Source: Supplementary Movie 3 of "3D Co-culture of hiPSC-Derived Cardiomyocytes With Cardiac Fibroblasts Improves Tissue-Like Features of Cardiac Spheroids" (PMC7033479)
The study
The authors grow scaffold-free spheroids from human induced-pluripotent stem cell-derived cardiomyocytes and primary human fetal cardiac fibroblasts, mixed 4:1, and compare them with single-type and flat cultures. Large spheroids (about 400 µm across) are made in hanging drops and small aggregates (about 50 µm) in non-adhesive microwells.

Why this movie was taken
Movies 3 and 4 show intracellular calcium in standard-sized spheroids and in small aggregates. This file is probably the standard-sized spheroid, but it has no descriptive caption, so the size class and exact cell mix are not certain. Green is taken to be the fluorescence of a calcium indicator (brighter when calcium rises); the main text does not name the dye. Single panel. The printed label "spontaneous rate" means no external electrical pacing; it is on the first and last frames, and whether it changes in between is not known. Frame interval, temperature and scale are not given.

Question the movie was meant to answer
How does the calcium signal behave over time and across the visible part of the spheroid?

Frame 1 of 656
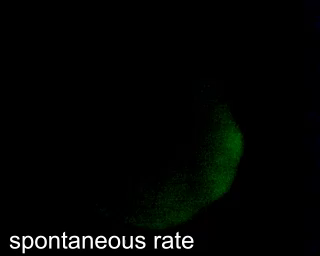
This microtissue is a ball of human iPSC-derived cardiomyocytes, probably mixed 4:1 with fetal cardiac fibroblasts, that have adhered to one another without a scaffold. In cardiomyocytes generally, an action potential opens L-type calcium channels, the entering calcium triggers ryanodine receptors to release more from the sarcoplasmic reticulum, and the rise drives contraction until SERCA and the sodium-calcium exchanger clear it. Gap junctions pass the depolarisation from cell to cell, so a well-coupled spheroid can fire as one unit. Fibroblasts lack this excitation machinery; they mainly supply matrix and may load the myocytes electrically. With no pacing, any beat must come from the cells' own automaticity, and the movie tests whether calcium rises rhythmically and whether the visible region rises together.

Here the indicator is dim, strongest in two patches along a curved rim and fading inward, with no cell outlines resolved. That suggests low cytosolic calcium, probably between beats, although one frame cannot exclude the start or tail of a transient. The crescent probably reflects dye loading and optical access at one edge of the spheroid as much as calcium itself, so the dark interior cannot be read as silent or dead tissue.

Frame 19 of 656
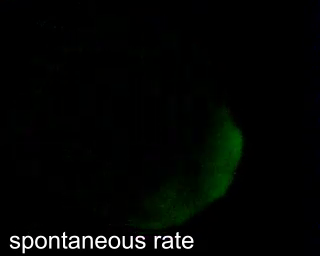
The cardiomyocytes have completed one spontaneous calcium transient and are back near diastolic levels, which supports the earlier reading of frame 1 as a rest between beats. Calcium stays low through about frame 5, then the whole visible spheroid is bright by frame 7, including the far margin and a dimmer side lobe. No wavefront is caught crossing it, so the cells are probably coupled well enough, presumably through gap junctions, for excitation to outrun this sampling.

The near rim, with its two brightest patches, peaks around frames 7 to 9, but calcium holds no plateau across the tissue: the far margin is already fading at 9 and nearly dark at 11, when the overall signal has halved. The near rim loses signal more slowly, and the decline flattens towards 19. A steep rise and longer decay fit rapid calcium entry and store release, followed by slower clearance, probably by SERCA and the sodium-calcium exchanger, although dye kinetics also shape the decay. The centre brightens less, probably because dye and light reach it poorly. Tissue beyond the upper margin lights up too; whether it is connected is unclear.

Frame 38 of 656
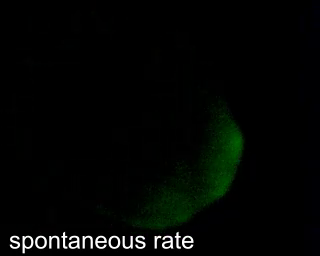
The cardiomyocytes fire a second spontaneous calcium transient, so the spheroid is beating repeatedly under its own automaticity. Calcium sinks until about frame 23, jumps across the whole visible tissue by 25, peaks near 27, and is already falling at 29, with the tail lasting to 38. The two upstrokes are about 19 frames apart, but two beats cannot establish regularity. The same rim patches peak again, which fits stable local differences in dye, optics or cells.

The rise is shared, but the time course is not identical everywhere. By frame 29 the side lobe and far margin have dimmed strongly while the near rim is only just past its peak. Those cells may clear calcium faster, though movement out of focus could contribute. The upper and far margins also shift inward, probably as calcium-bound troponin permits contraction, and the neighbouring tissue comes further into view, hinting at a mechanical connection.

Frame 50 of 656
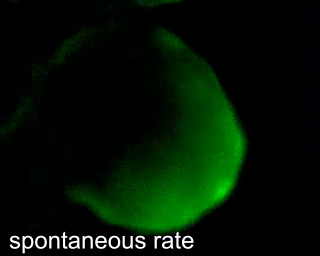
The cardiomyocytes fire a third spontaneous transient, and its timing makes a steady intrinsic rhythm more convincing. Calcium sinks until about frame 43 and is high throughout the visible tissue by 44 to 45, placing this upstroke about 19 frames after the last. A stable pacemaking focus that captures the whole spheroid through coupled cells would give this pattern, but no site of origin can be seen.

The regional difference also returns. By frame 48 the side lobe has lost most of its signal and the far margin about half, while the near rim remains bright through 50. Repetition in the same places argues for a lasting property of the tissue, such as faster clearance or a weaker signal that fades below detection sooner. Within the rim, the lower patch brightens first and then fades first, while its neighbour peaks slightly later and sharpens; contraction carrying cells into focus could contribute, so this need not mean a later calcium peak.

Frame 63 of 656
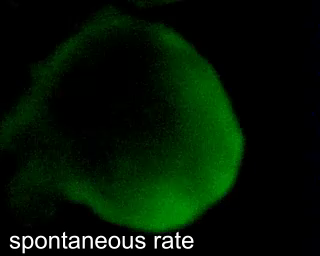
The cardiomyocytes clear calcium from their third beat, then fire a fourth. The indicator drops quickly from frame 50 and sinks by ever smaller steps to its minimum near 61. In the near rim this decline follows one smooth exponential, losing a similar fraction of the excess at each step, as expected if SERCA and the sodium-calcium exchanger remove calcium in proportion to how much is left, with dye unbinding also shaping the curve. No gradual rise precedes the next upstroke, so any pacemaker calcium release is too small, local or deep to detect here.

By 63 the rim, far margin and side lobe are all lit, again without a visible wavefront. Four upstrokes, averaging about 19 frames apart, strengthen the case for one stable rhythm captured by coupled cells. Early in this beat the lower rim patch leads in brightness while its neighbour is still diffuse, the reverse of frame 50. The far margin also sits further out than it did then, so calcium has probably risen before much shortening, as excitation-contraction coupling predicts. That supports contraction as a contributor to the late sharpening of the neighbouring patch.

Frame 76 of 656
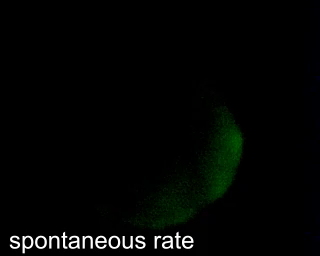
The cardiomyocytes bring their fourth transient to its peak and then clear it, and this beat shows better where the regional difference arises. Calcium is still climbing at frame 63. By 65 the near rim, far margin and side lobe are all near their brightest, so no region is clearly activated ahead of the others. The far margin and side lobe then dim by 67 and are almost gone by 69, while the near rim stays high. That weakens my earlier suggestion of earlier activation and favours faster decay there, although a dark display cutoff would exaggerate loss from weakly labelled tissue.

Both rim patches sharpen together at 65, but the lower one fades first, so local removal or movement through focus probably separates them. The tissue beyond the upper margin rises and falls with the spheroid, as expected if it is coupled. After a steep fall to 72, decay slows to 76, where calcium nears its resting level.

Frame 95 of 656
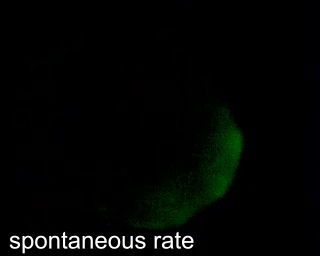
The cardiomyocytes rest, then fire a fifth whole-spheroid transient and clear most of it, so each beat still empties before the next begins. Calcium creeps down from 76 to its minimum at about 81, with no detectable ramp beforehand. By 85 the near rim, far margin, side lobe and the tissue beyond the upper margin are all bright, so excitation again probably spreads faster than this sampling resolves.

The far margin and side lobe have faded almost completely by 89 while the near rim stays clearly lit, repeating the decay difference of the last beat; weak dye there could still exaggerate it. Calcium then falls further to 92 and more slowly to 95, close to the level at 76, with no sign of diastolic calcium building up.

This upstroke, near frame 82, follows the fourth by about 19 frames, the same spacing as the earlier beats, so the pacemaker is keeping an even rhythm.

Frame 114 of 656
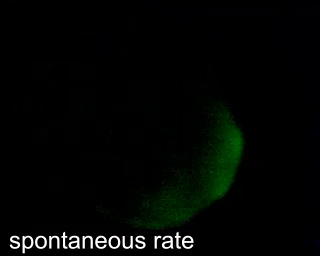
The cardiomyocytes fire a sixth spontaneous transient and clear most of it, again on time. Calcium sinks to about frame 100 and is already rising across the visible tissue at 101, about 19 frames after the fifth upstroke. Six beats with the same spacing point to one dominant pacemaker discharging evenly and capturing the coupled tissue each time.

At 101 the signal is still climbing, yet the rim, far margin and side lobe are all lit, so excitation spreads faster than the indicator takes to peak. The lower rim patch leads while diffuse, then both patches are sharp by 105, consistent with contraction following calcium. By 108 the far margin and side lobe are nearly gone and the rim has dimmed less. The decline flattens to 114, near the level at 95, so calcium handling looks stable.

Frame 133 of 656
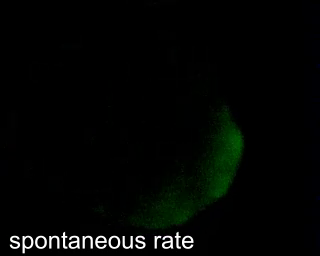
The cardiomyocytes fire a seventh spontaneous transient and again clear most of it. Calcium sinks to about frame 119 and is up throughout the visible tissue by 120 to 121, about 19 frames after the sixth upstroke, so the even rhythm continues.

The broad lower rim patch at 120 becomes compact by 123 and lies closer to its neighbour; over a beat the two patches approach by roughly a tenth to a seventh of their separation and then part again as calcium falls. The cells there have probably shortened as calcium engaged troponin, further evidence that movement shapes these local signals. By 127 the far margin and side lobe are almost gone while the near rim stays bright. At 133 the level resembles 114, so each cycle still restores low calcium.

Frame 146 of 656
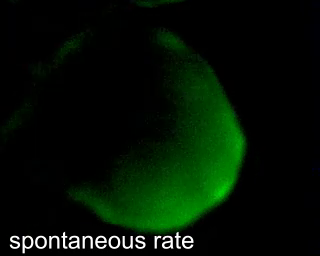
The cardiomyocytes finish emptying calcium from their seventh beat, then fire an eighth whole-spheroid transient. The signal creeps down to its minimum at about frame 139, and by 142 the near rim, far margin, side lobe and neighbouring tissue are all bright, with the rim already near its peak, so the upstroke began just after 139. That is about 19 frames after the seventh, so the pacemaker still discharges evenly.

By 144 the side lobe has almost vanished and the far margin has faded, while the near rim stays bright to 146, again suggesting faster decay or weaker detectable dye there. The lower rim patch dissolves as its neighbour stays compact, a repeatable sequence that fits contraction moving cells through focus.

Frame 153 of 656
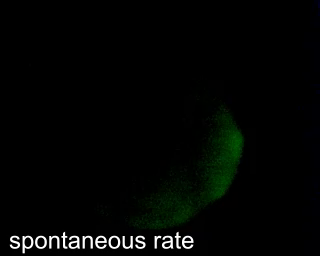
The cardiomyocytes are clearing calcium from their eighth beat. The near rim, still bright at frame 146, dims along its whole length by 147 and again by 148, then changes little from 151 to 153. This is the steep middle of a smooth decline that had already begun: the lower rim patch has been losing signal since about 142, and the near rim sinks close to exponentially. As the membrane repolarises, L-type entry and store release should end, leaving SERCA and sodium-calcium exchange to take calcium down at a rate that falls with what remains, with dye unbinding also shaping the tail. The decline is not uniform even within the rim, since the outermost stretch loses signal more slowly than the lower patch.

The signal disappears from the dimmest places first: the last traces of the far margin and the upper end of the rim by 147 to 148, then the lower end, leaving the two brightest rim stretches. Equal clearance under a display cutoff would give that order, so this late decay alone adds little to the evidence for faster removal at the far margin. No new upstroke has begun.

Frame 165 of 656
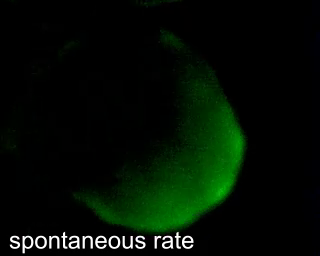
The cardiomyocytes reach full diastole and then fire a ninth whole-spheroid transient. The signal drifts down to its minimum at frame 157, again with no detectable ramp, and by 159 the near rim, far margin, side lobe and neighbouring tissue are all lit while calcium is still climbing. This upstroke follows the eighth by about 19 frames, the same interval as before, so the pacemaker shows neither drift nor detectable beat-to-beat variation.

The lower rim patch is broad at 159, then becomes compact and lies closer to its neighbour at 161, probably as shortening follows the calcium rise. By 163 the far margin and side lobe have lost much of their signal while most of the near rim has dimmed only slightly. A display cutoff alone explains that less easily than the late decay at 153, so faster local clearance or movement out of focus regains some weight. By 165 the near rim is falling too.

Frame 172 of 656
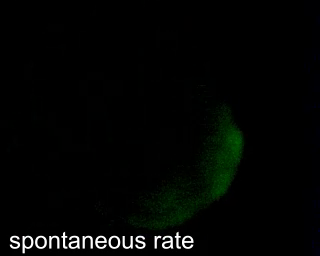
The cardiomyocytes carry the ninth beat's calcium removal from large early losses into a slow tail. The indicator falls steeply from frame 165 to 169 and only slightly between 171 and 172, the same smooth, near-exponential decline as in earlier beats. Each step probably shrinks because falling cytosolic calcium leaves SERCA and the sodium-calcium exchanger less to work on.

The near rim dims along its whole length, so all its cells are clearing calcium, though not at identical rates. Signal is lost first at the faint far margin, neighbouring tissue and upper end of the rim by 167, then in the inner tissue and lower end. As at 153, a display cutoff could produce that order, so this tail adds little evidence for regional clearance rates.

The compact spot on the near rim at 165 becomes diffuse by 169. Relaxation as calcium leaves troponin may be moving those cells out of focus, though fading alone would blur it too. No new upstroke appears, as the roughly 19-frame rhythm predicts.

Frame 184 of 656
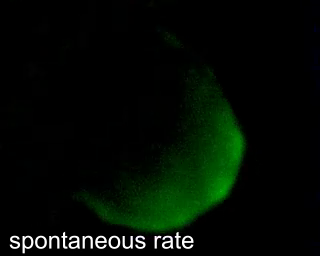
The cardiomyocytes fire a tenth spontaneous transient from full diastole and are already removing its calcium by frame 184. The indicator keeps sinking to a minimum at 176 with no detectable ramp, then by 180 the near rim, far margin, side lobe and neighbouring tissue are all bright. Both rim patches are compact there, as they were at 161, so this beat was probably caught near its peak with shortening under way. The upstroke therefore likely began soon after 176, about 19 frames after the ninth. Ten beats still average close to 19 frames, which fits one dominant pacemaker capturing coupled tissue.

By 184 the far margin and side lobe are gone, while the near rim has dimmed but remains clearly visible. The four-frame gap hides which faded first, so this beat cannot separate faster clearance from weak dye. The lower rim patch has spread into a diffuse glow while its neighbour stays more distinct, repeating the sequence attributed partly to movement through focus.

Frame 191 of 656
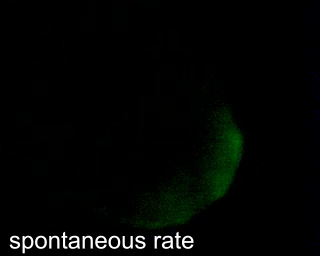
The cardiomyocytes take the tenth beat's calcium from rapid removal into the slow tail. The indicator drops most between frames 184 and 187, then less at each step to 191, and the near rim dims along its whole length. The faintest tissue, beyond the upper end of the rim, vanishes first, and the ends of the rim then shorten. Equal clearance under a display cutoff would again give this order.

By 191 almost three-quarters of the roughly 19-frame cycle has passed, yet calcium is still sinking, so removal fills most of each beat and leaves little flat diastole. In single iPSC-derived ventricular-like cardiomyocytes the calcium transient lasts about 2.4 times as long as the action potential (PMC6078349), so a long tail after repolarisation is expected of these cells. Slow uptake by immature stores could contribute, and dye buffering could prolong it too.

A shallow dent between the two lower bright rim regions is clear at 189 to 191, when the cells should be relaxing, so the dent belongs to the resting outline and is not a sign of shortening.

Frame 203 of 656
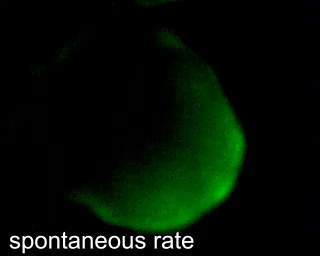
The cardiomyocytes let calcium sink almost to the end of the cycle, then fire an eleventh whole-spheroid transient. The indicator dips slightly until 195 with no detectable ramp, and by 197 all visible regions are lit while still climbing. Even a two-frame gap catches no wavefront, as expected of well-coupled cells. This upstroke follows the tenth by about 19 frames, matching the eleven-beat average, so the pacemaker remains steady.

Calcium peaks together across the spheroid at 199, yet by 201 the far margin and side lobe have faded strongly while the near rim barely dims. A display cutoff alone explains this poorly, so faster clearance there, or movement out of focus, gains weight. Movement is plausible: the upper end of the near rim shifts inward from 197 to 203, and neighbouring tissue moves further into view by 199, probably because shortening follows the calcium rise. The rim patches likewise start diffuse, become compact at 199, and the lower one fades first.

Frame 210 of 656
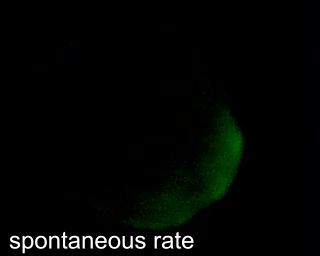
The cardiomyocytes are well into clearing their eleventh beat, passing through the steepest loss in the near rim and into the slow tail. The drop from frame 203 to 204 is large and spans the whole near rim; by 208 to 210 the signal changes little. This is not the end of a plateau, because by 203 the lower rim patch had already lost almost a third of its peak and the upper end of the rim about three-quarters. The near rim falls fastest about seven frames after each upstroke, while the upper end and far margin do so about two frames earlier. Such repeatability suggests a stable balance of repolarisation and calcium removal in each region, although no voltage is recorded here.

The last far-margin signal and neighbouring tissue nearly vanish by 204 and the rim's ends follow by 208, the order a display cutoff alone could give. The compact rim spot softens as calcium falls, through relaxation or simple fading. The shallow dent beside it is clearer at 207 to 210 than at 203, again making it a poor sign of shortening. No new upstroke has begun.

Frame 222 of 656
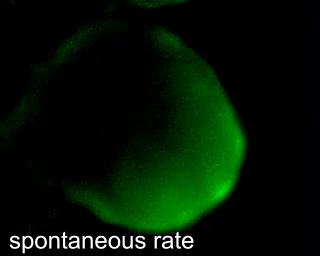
The cardiomyocytes let calcium sink to its minimum near frame 215, with no detectable ramp, then fire a twelfth whole-spheroid transient. By 216 to 217 the near rim, far margin, side lobe and neighbouring tissue are all bright, about 19 frames after the eleventh upstroke. The average remains close to 19, so the same pacemaker probably still captures the coupled tissue.

Decay again differs by region. At 216 the far margin and the lower end of the near rim look similarly bright, yet by 220 the far margin has faded strongly, the side lobe is almost gone, and that end of the rim remains clear. A display cutoff should affect equally bright tissue alike, so faster calcium clearance or movement out of focus becomes more likely. The faint central glow also vanishes by 220, but it may include scattered light.

The lower rim patch leads while diffuse at 216, then its neighbour sharpens by 220, probably as contraction follows calcium. By 222 the near rim is already falling, the lower patch more than its neighbour.

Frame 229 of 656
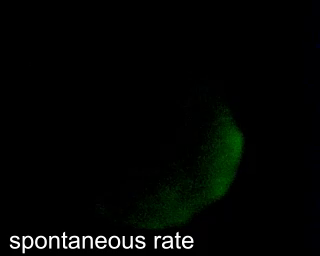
The cardiomyocytes pass through the steep part of the twelfth beat's calcium removal and into the slow tail. The near rim dims along its whole length between frames 222 and 223 and again by 224, then changes much less through 227 to 229. The near rim falls fastest about seven frames after the upstroke, the same delay as in the eleventh beat, so the time course of release and removal there is reproducible. How much of it is set by action potential duration cannot be told without voltage.

The far margin vanishes by 223, as its already weak signal would predict. More tellingly, the upper and lower ends of the near rim look similarly bright at 222, yet the upper end is almost gone by 223 while the lower remains visible to 224. A display cutoff explains this poorly, so faster clearance or relaxation carrying the upper cells out of focus is possible. The compact rim spot softens as calcium falls, and no new upstroke has begun.

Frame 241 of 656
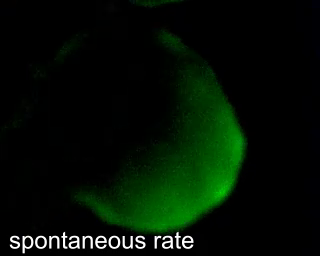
The cardiomyocytes reach diastole and fire a thirteenth whole-spheroid transient, then begin clearing it. Calcium sinks to its minimum at frame 233 with no detectable ramp, and by 235 the near rim, far margin and side lobe are all lit while still climbing. This upstroke follows the twelfth by about 19 frames and the long-run average is unchanged, so the pacemaker shows no drift and coupled tissue still follows every beat.

All visible regions are near their brightest at 237. By 239 the side lobe and far margin have dimmed while the near rim holds, and by 241 the far margin is almost gone. The upper stretch of the near rim, about as bright as the lower end at 239, is clearly dimmer than it by 241. This supports the regional difference noted at 229: faster clearance or movement out of focus, more than a display cutoff. The lower rim patch again peaks compact at 237, then fades before its neighbour, consistent with shortening moving cells through focus.

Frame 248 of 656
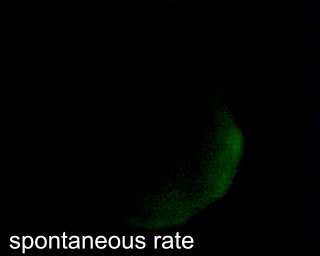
The cardiomyocytes carry their thirteenth beat from rapid calcium removal into the slow tail. The indicator drops strongly along the whole near rim from frame 241 to 243 and again to 245, then only slightly through 247 to 248. The steepest loss comes six to eight frames after the upstroke, matching earlier beats, so release and removal keep a consistent time course.

The upper end of the rim nearly vanishes by 243 while the lower end lasts faintly to 245, but the upper end was already dimmer at 241, so a display cutoff could explain that order. More informative, the lowest rim stretch and the outermost rim look nearly equally bright at 241, yet the lowest is dimmer by 248. The outermost rim has the slowest decay of any region followed, which fits slower clearance there, although contraction and relaxation moving that edge, or a higher resting signal, could contribute. The compact spot between them is diffuse by 243, as either relaxation or fading would produce. No new upstroke has begun.

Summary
The spheroid behaves as one self-excited unit. Its cardiomyocytes probably depolarise by their own automaticity, pass the excitation through gap junctions, raise calcium by channel entry and store release, then clear it with SERCA and the sodium-calcium exchanger. These mechanisms come from other work (for iPSC-cardiomyocytes, PMC3069979); the movie shows only calcium and some tissue movement.

From frames 1 to 248 calcium rose 13 times, with upstrokes near frames 6, 24, 44, 63, 82, 101, 120, 139, 158, 177, 196, 216 and 235. The interval is 19.1 frames every time, with a scatter of about a tenth of a frame or less, so long and short intervals read from single frames were sampling error. Calcium peaks two to four frames after each upstroke and then declines without a plateau; in the near rim the fall is close to a single exponential. Peak and diastolic levels do not drift. The two bright rim patches draw together by about a tenth to a seventh in each beat, and the upper margin moves inward, probably through contraction.

Later in the file, from about frame 275, the label changes to 2 Hz electrical pacing. Calcium then rises every 9.5 frames, one beat per expected stimulus, with lower peaks and higher diastolic levels, as expected when less time is left for removal. If the label is right, the movie runs at about 19 frames per second and the spontaneous rate is close to 1 Hz.

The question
Largely answered. Over time, calcium rises very regularly and returns to the same low level; frames 1, 76, 153 and 248 show this clearly. Across the visible spheroid the rise is shared: near rim, far margin and side lobe are all lit by frames 63, 101, 159 and 197. Combining the beats, these regions start to rise within about a quarter of a frame of one another, so any conduction delay is probably below about 15 ms. Decay is less uniform, with the far side fading before the near rim at 65 to 69, 199 to 203 and 216 to 220. The dark centre, site of origin, conduction speed and size class remain unresolved.

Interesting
The far margin and side lobe lose signal before the near rim. A display cutoff alone cannot produce this, because at the same near-rim brightness they are bright on the way up and dark on the way down. Those cells may clear calcium faster or have shorter action potentials, perhaps through differences in maturity or fibroblast content. Confidence is moderate that the difference is real and low in its cause, because movement and scattered light remain possible. Ratiometric calcium and voltage imaging with contraction blocked, followed by staining for SERCA and fibroblasts, would test this.

Tissue beyond the upper margin fires with the spheroid (visible at 203), in the spontaneous part on every beat. It may be electrically joined or part of the same body. The co-firing is fairly certain, the connection is not. A wider field, then cutting the contact or blocking gap junctions, should show whether the rhythms separate.

The spontaneous rhythm is strikingly regular, and its period is almost exactly twice the paced one. This may be a very steady pacemaker, but regular driving near 1 Hz would look the same. A stimulus trace, or a longer unpaced recording, would settle it.

Calcium keeps sinking almost until each upstroke, leaving little flat diastole. SERCA may be immature, or dye may buffer calcium. Confidence is moderate in the pattern, low in the cause. Lower-affinity dye, slower pacing and SERCA inhibition or overexpression would distinguish these.

